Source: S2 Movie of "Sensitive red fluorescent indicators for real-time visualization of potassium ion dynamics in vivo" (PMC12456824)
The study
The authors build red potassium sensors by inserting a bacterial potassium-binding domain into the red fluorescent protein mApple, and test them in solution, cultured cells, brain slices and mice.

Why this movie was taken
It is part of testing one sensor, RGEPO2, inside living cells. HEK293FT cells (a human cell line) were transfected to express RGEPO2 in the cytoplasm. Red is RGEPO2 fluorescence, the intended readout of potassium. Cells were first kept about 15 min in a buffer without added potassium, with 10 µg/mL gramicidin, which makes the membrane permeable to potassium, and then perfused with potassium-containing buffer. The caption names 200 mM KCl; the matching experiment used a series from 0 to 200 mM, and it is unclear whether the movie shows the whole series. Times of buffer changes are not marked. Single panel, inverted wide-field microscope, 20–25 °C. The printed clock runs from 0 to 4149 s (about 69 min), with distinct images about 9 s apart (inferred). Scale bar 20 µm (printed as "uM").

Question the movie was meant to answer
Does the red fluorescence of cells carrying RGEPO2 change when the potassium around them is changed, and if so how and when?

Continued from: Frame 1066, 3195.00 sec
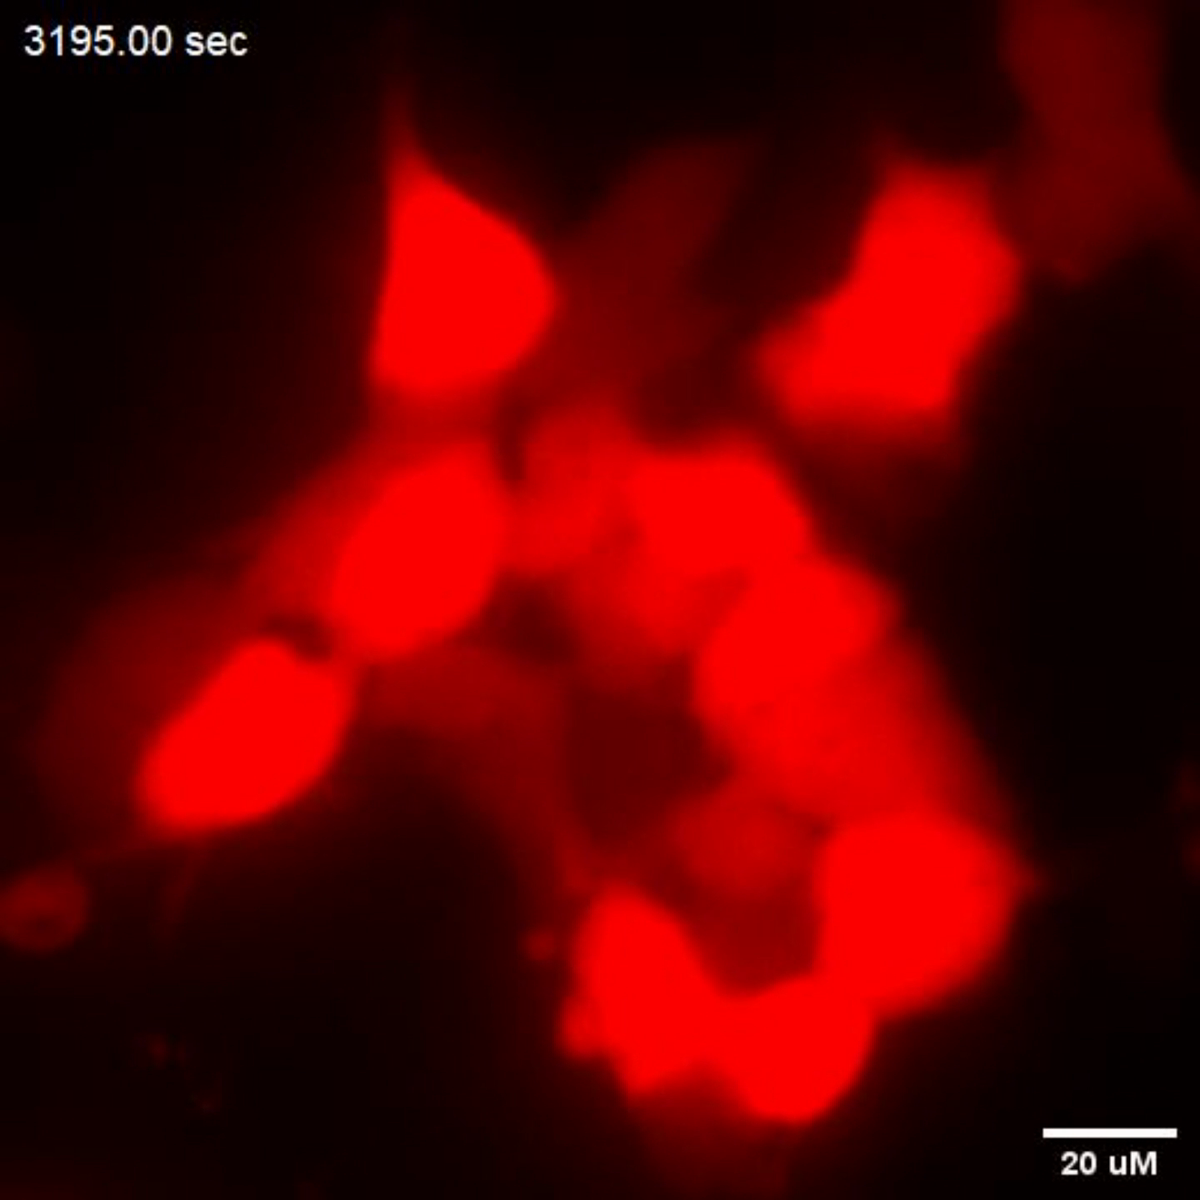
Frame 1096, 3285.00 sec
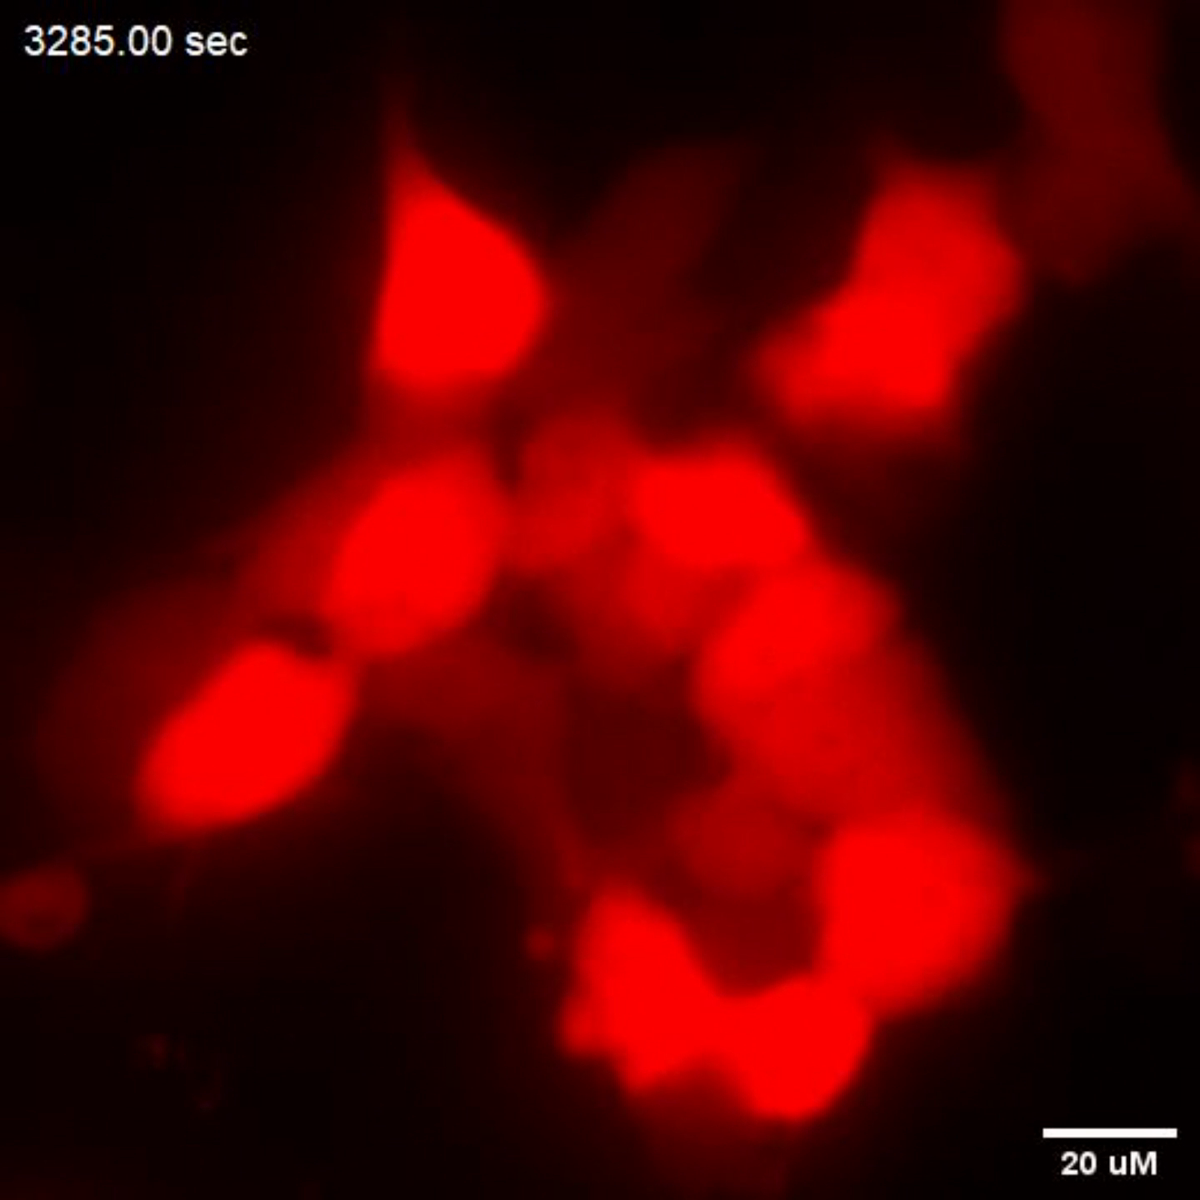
The cells are still losing RGEPO2 signal, with no plateau yet: dim cells fall another 14% or so by 3285 s, somewhat more slowly than in the minutes before. That curve fits cytoplasmic potassium leaving through gramicidin, probably in exchange for sodium, and drawing nearer a lower bath level as sensor unbinds. The fall has taken nearly 280 s so far, longer than most of the upward steps. Gradual washout of the chamber could explain this, as could slow ion exchange across the membrane. Acidification, or dilution by re-entering water, remains possible.

The cell bodies largely hold their outlines and contacts, so major swelling is unlikely to drive this part of the decline. The bright cell at the far side of the group now shows a dimmer upper portion, exposed as clipping recedes, probably a thinner region or an overlapping neighbour. Sensor remains inside the cells, and none bursts.

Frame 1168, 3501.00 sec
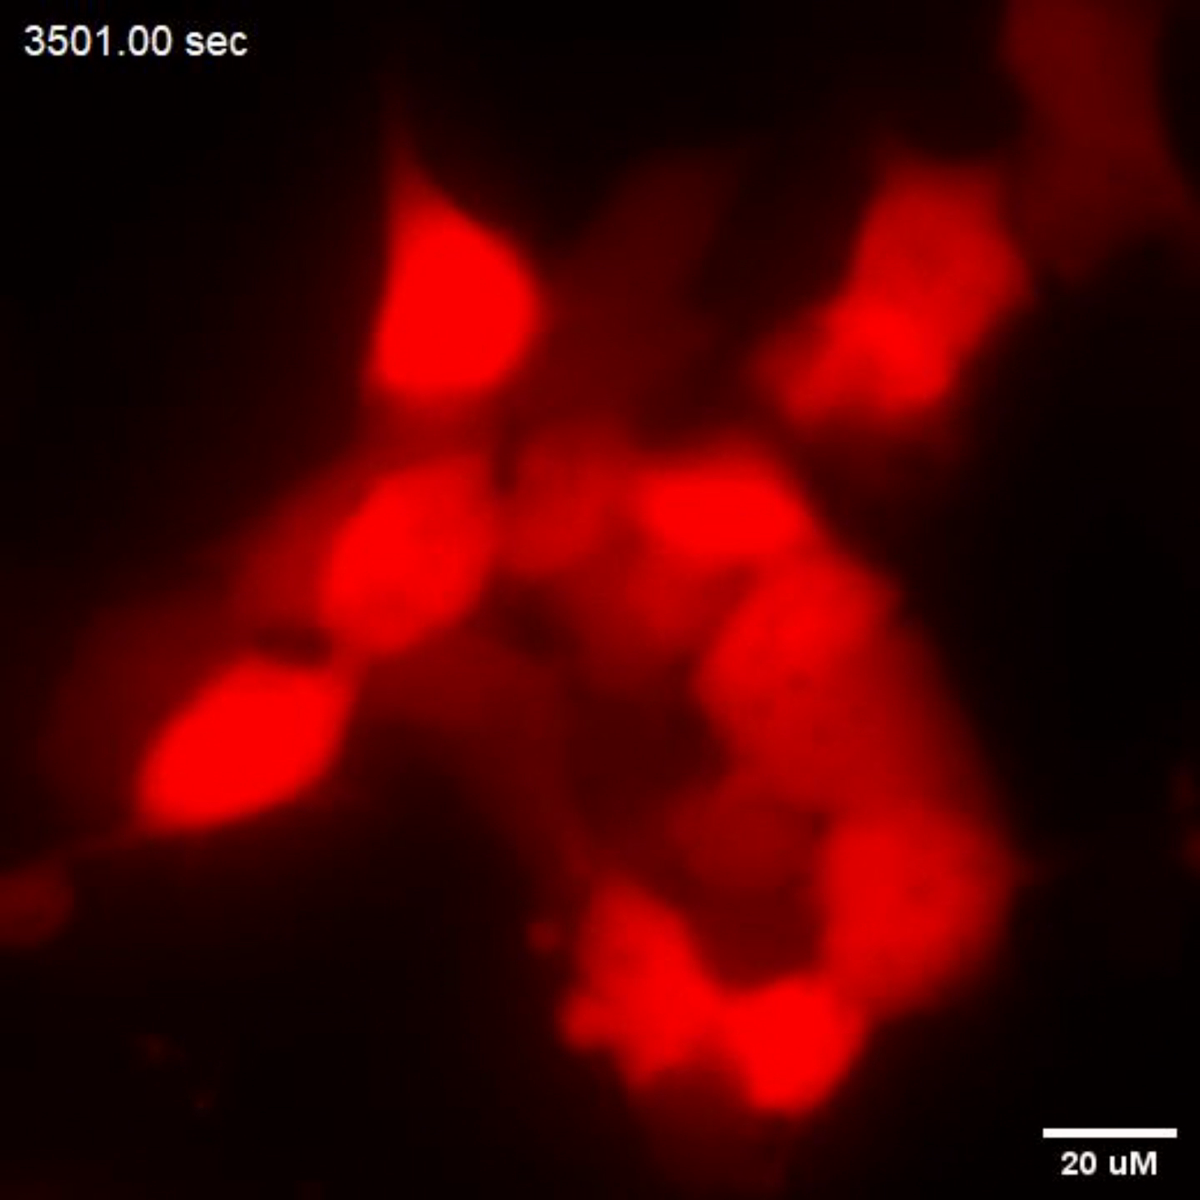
The cells keep losing RGEPO2 signal, but ever more slowly: dim cells fall by about 11% from 3285 to 3501 s, most of it before about 3400 s. The lower column cell and its bright neighbours fade through about 3429 s, then change less, while dim cells inside the group lose a comparable share of their smaller signal. Residual potassium leaving through gramicidin as the bath finishes washing out would produce this tail. Bleaching is harder to exclude here than during the steep fall, because the decline is gentle, and slow escape of sensor or falling pH could add to it. The spindle-shaped and tapered cells still look clipped in their centres, so their apparent stability says little.

Cell outlines and contacts barely change, which argues against marked swelling or lysis. As clipping recedes, the lower column cell shows uneven interior signal and small dark spots, probably nucleoli or vesicles that exclude sensor rather than newly formed structures. The rounded body near the spindle-shaped cell's tail shifts slightly away, but no further cell bursts.

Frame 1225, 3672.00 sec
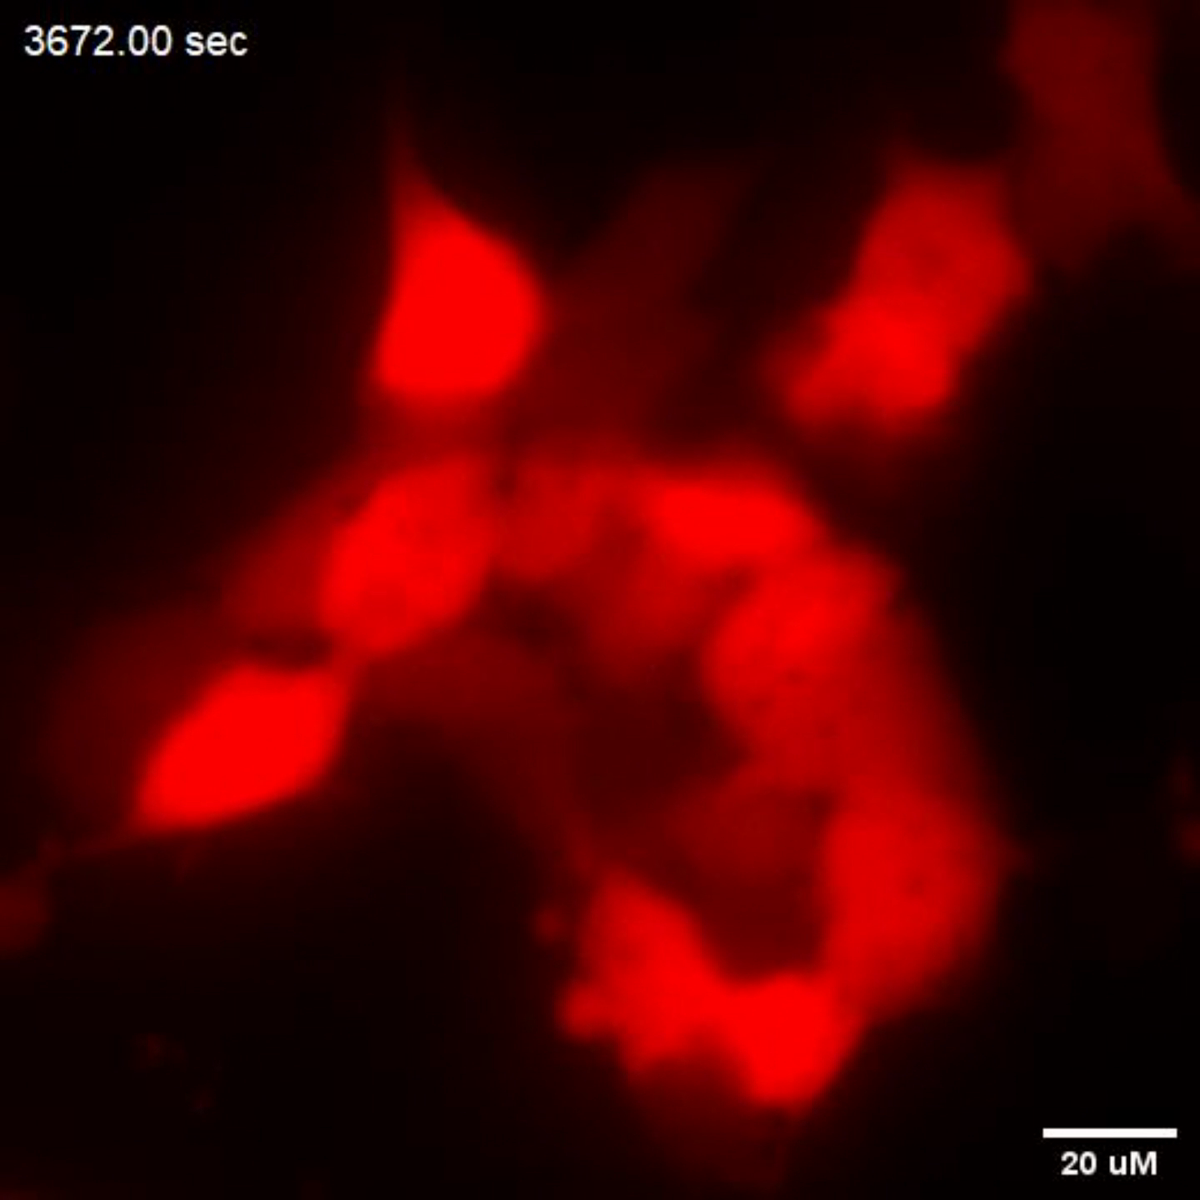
The cells have nearly stopped losing RGEPO2 signal. Typical regions fade by only 1–3% between 3501 and 3672 s, in the column and inside the group alike, with no shared step. Cytoplasmic potassium has probably come close to balance with the lower-potassium bath through gramicidin. After a fall that slowed continuously from about 3200 s, this is the first stretch level enough to be an endpoint. It also suggests that bleaching and sensor leakage are slow, making washout of residual potassium the more likely cause of the earlier tail. The spindle-shaped and tapered cells remain clipped and cannot report a small loss.

Cell shape adjusts only a little: the large outer column cell narrows slightly, and the rounded body near the spindle-shaped cell's tail moves farther off and dims. Small dark spots sharpen in several cells, as do fine processes near that tail. A slight focus shift could explain both, so new vacuoles cannot be inferred. No further cell bursts.

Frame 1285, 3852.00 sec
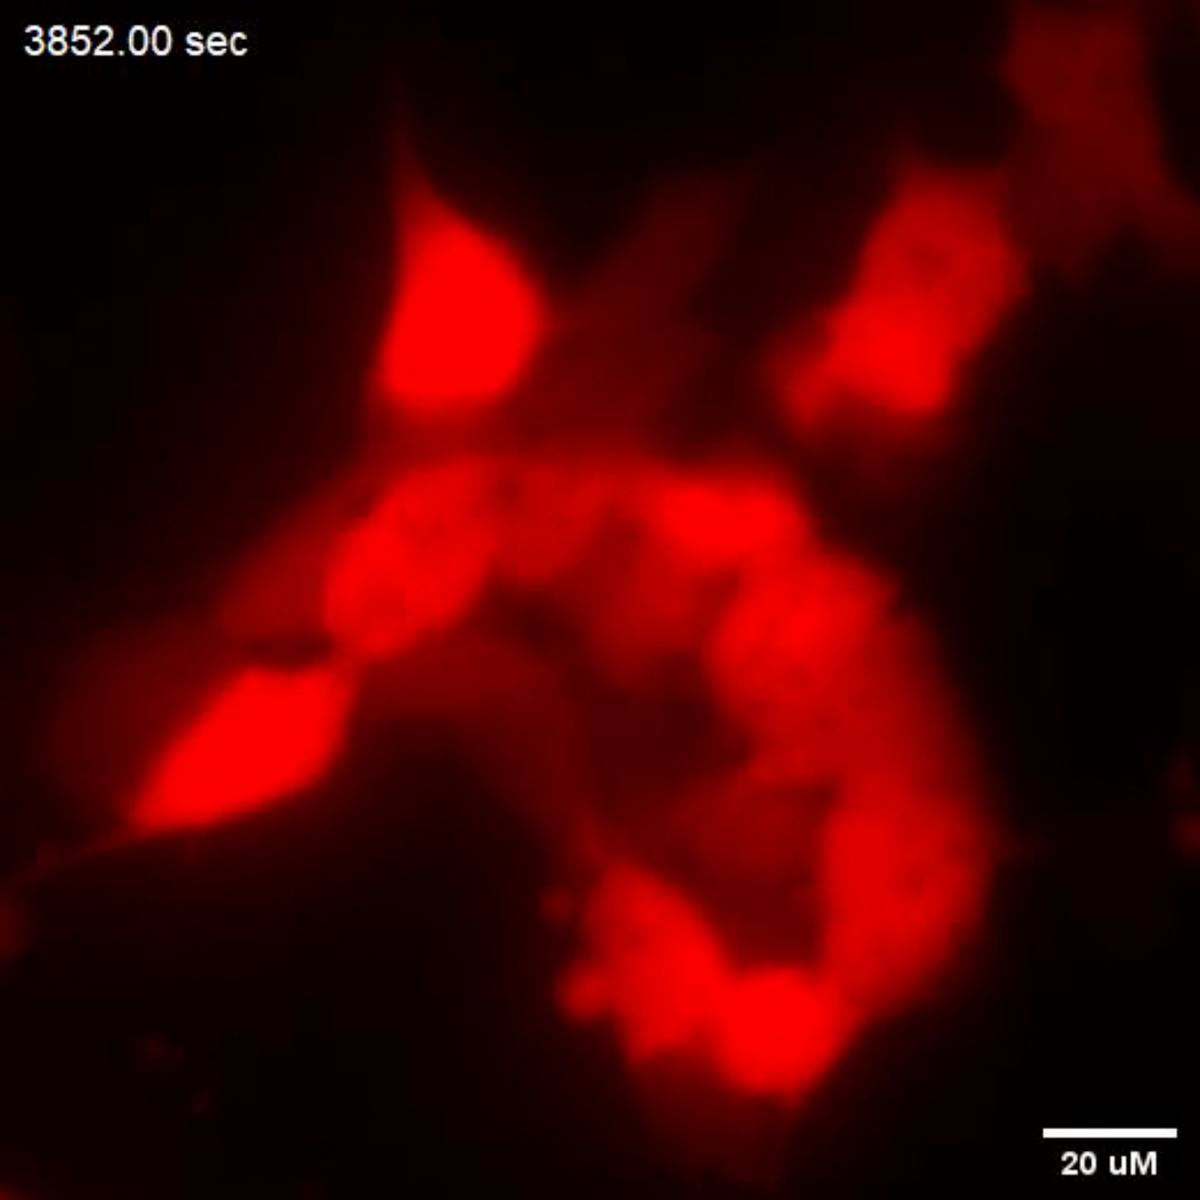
The cells hold a steady RGEPO2 signal with no shared rise or fall. The unclipped column cells and the dim cells around the central gap look almost the same at 3852 s as at 3672 s. This strengthens the reading that the endpoint has been reached, with cytoplasmic potassium probably balanced through gramicidin against an unchanged, lower-potassium bath. Bleaching and sensor leakage must be slow, because either would keep lowering these cells. The spindle-shaped and tapered cells are still clipped and add little evidence.

Slow shape changes continue without a matching change in signal. The lowest bright cell of the group becomes rounder, and its neighbour's side bulge narrows at its base into a more distinct bleb, probably as adhesion and cortex weaken or as cells regain water in a less concentrated bath. The bright pair apart from the group also draws in at its lower edge. The rounded body by the spindle-shaped cell's tail drifts farther off, which suggests it is loosely attached. No further cell bursts.

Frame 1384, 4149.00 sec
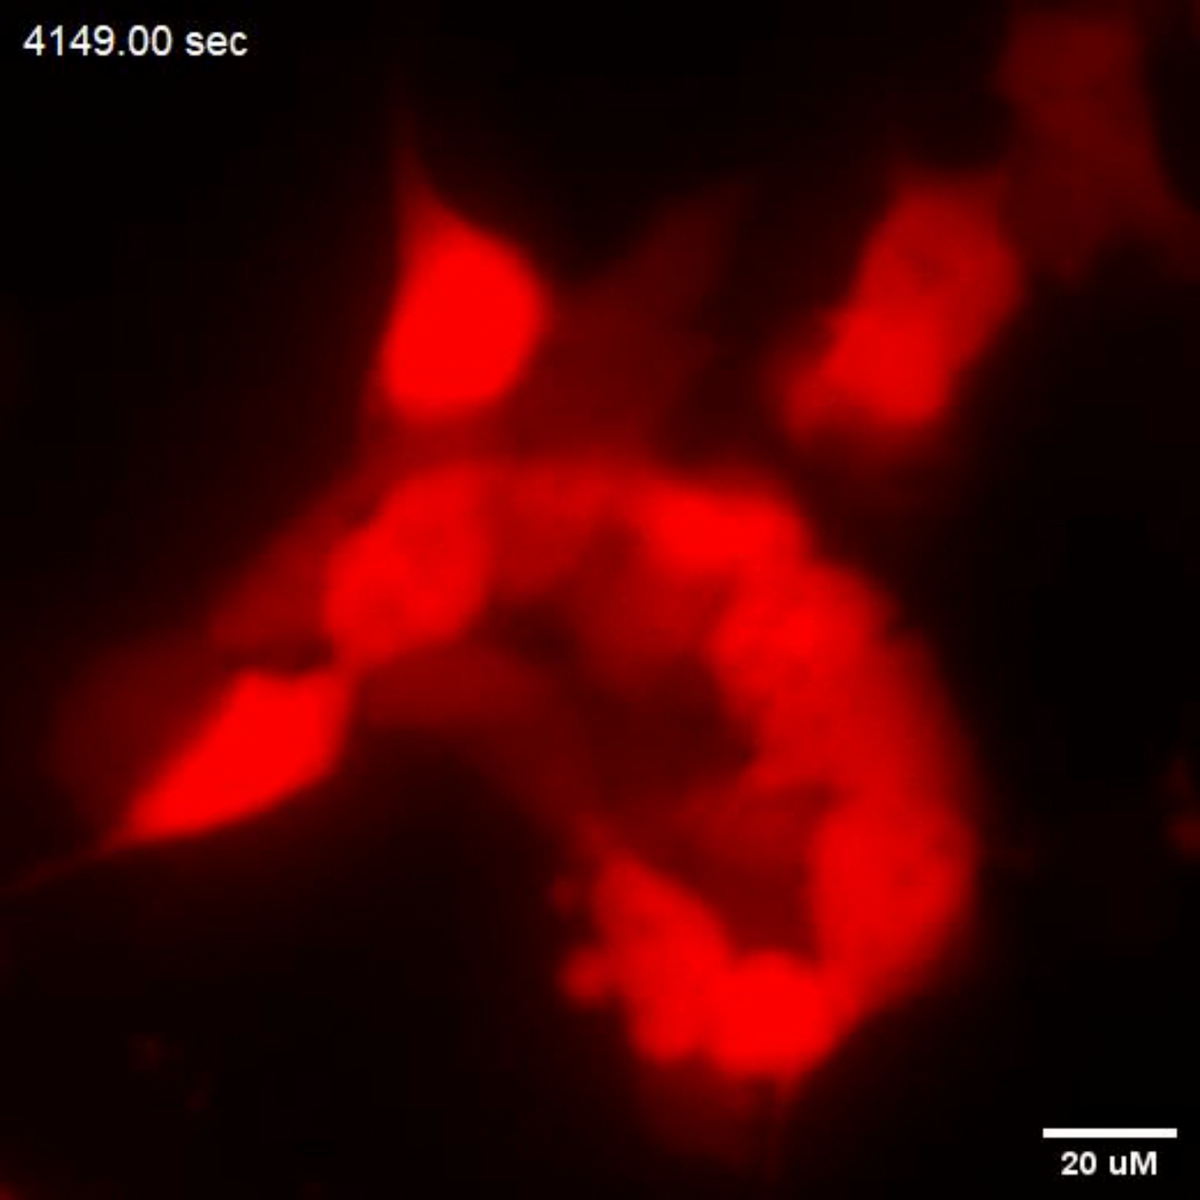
The cells end the recording near the same RGEPO2 level, with no shared step: typical regions lose only about 2% over the last 300 s. Larger changes are local and differ in sign. The bright pair apart from the group loses about 9%, while the column's middle brightens by a similar amount as its outer cell shifts inward, so movement and overlap of cells, not a common change in potassium, explain most of them. Cytoplasmic potassium has probably stayed balanced with an unchanged bath through gramicidin. The small common loss could be slow bleaching or sensor leakage and need not mean potassium is still falling. Because the final bath is unmarked, this plateau does not prove a return to zero potassium, and the clipped spindle-shaped and tapered cells cannot settle it.

The cells keep remodelling gradually while the signal stays nearly flat. The lowest bright cell draws its lower edge toward the group, exposing a thin strand that is probably a retraction fibre, and the outer column cell shifts inward. The neighbour's blebs remain attached. The spindle-shaped cell becomes more angular, and the rounded body near its tail is gone, probably drifted out of view. Cortical contraction or loosening adhesion fits better than swelling. The remaining cells retain sensor, and none visibly bursts.

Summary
Gramicidin channels let cytoplasmic potassium in these HEK293FT cells follow the bath, and RGEPO2 reports this by brightening as it binds potassium. The cells first dimmed by about 40% until 400–495 s, probably through residual potassium loss; later plateaus that barely fade make ordinary bleaching a weak explanation, though a reversible light-induced dimming or a pH fall is possible. They then brightened together between 495 and 531 s, and climbed more slowly from about 600 to 800 s while rounding. Four further shared rises began near 1180, 1615, 2080 and 2540 s, each adding roughly 20–30% in dim cells over about 2–3 min and ending in a plateau. This staircase, with starts 430–465 s apart, fits successive scheduled increases in bath potassium. From about 3006 s, after a similar interval, the cells dimmed together, steeply at first and then ever more slowly, nearly levelling from about 3500 to 4149 s. A lower-potassium bath is the likely cause.

The cells also changed shape. Between about 550 and 972 s many rounded, probably by swelling, and one isolated sphere faded in place at about 880–918 s, very probably by lysis. After about 2187 s some cells contracted and became angular. The remaining large cells kept most of their sensor, so selective ion permeability did not become general rupture.

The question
Largely answered in kind, not in calibration. RGEPO2 fluorescence clearly changes: it rises in shared steps from just after 495 s to about 2650 s, by about fivefold over its minimum in dim unclipped regions, and falls by about half from 3006 to 3500 s. The rises at 495–531, 1180–1323 and 1615–1700 s, with little accompanying shape change, show it best. Shared timing across bright and dim cells and level plateaus between support a potassium response, and the reversal rules out bleaching alone. The 600–800 s climb is less certain because the cells thicken then.

The movie cannot assign a concentration to any step, because the buffer changes are unmarked. Most cells clip on the display, so their amplitude is hidden. Dim cells still gained about 20% at the last step, so saturation was not shown. There is no pH, volume or potassium-insensitive sensor control.

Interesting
1. Many cells end brighter than they began: at 4149 s the column and spindle-shaped cells exceed their levels at 0 and 972 s. Remaining potassium, shrinkage or altered pH could explain this. I am confident of the offset in these cells, unsure of its cause. A timed zero-potassium wash with a co-expressed potassium-insensitive mApple and a pH sensor would test it.

2. Cells round early but contract later, around 2187–2650 s. Chloride and water entry may give way to hyperosmotic water loss as KCl rises. The shape changes are clear, the mechanism moderately likely at best. Constant-osmolarity buffers, chloride replacement and confocal volume measurements would separate the causes.

3. One isolated cell rounds from about 600 s, widens from about 17 to 18 µm, and loses its sensor in place within about 40 s, by 918 s, while its neighbours survive. Lone cells might be more fragile. Lysis is probable, but the link to isolation is weak with one case. Viability dye and many sparse and grouped cells would test it.

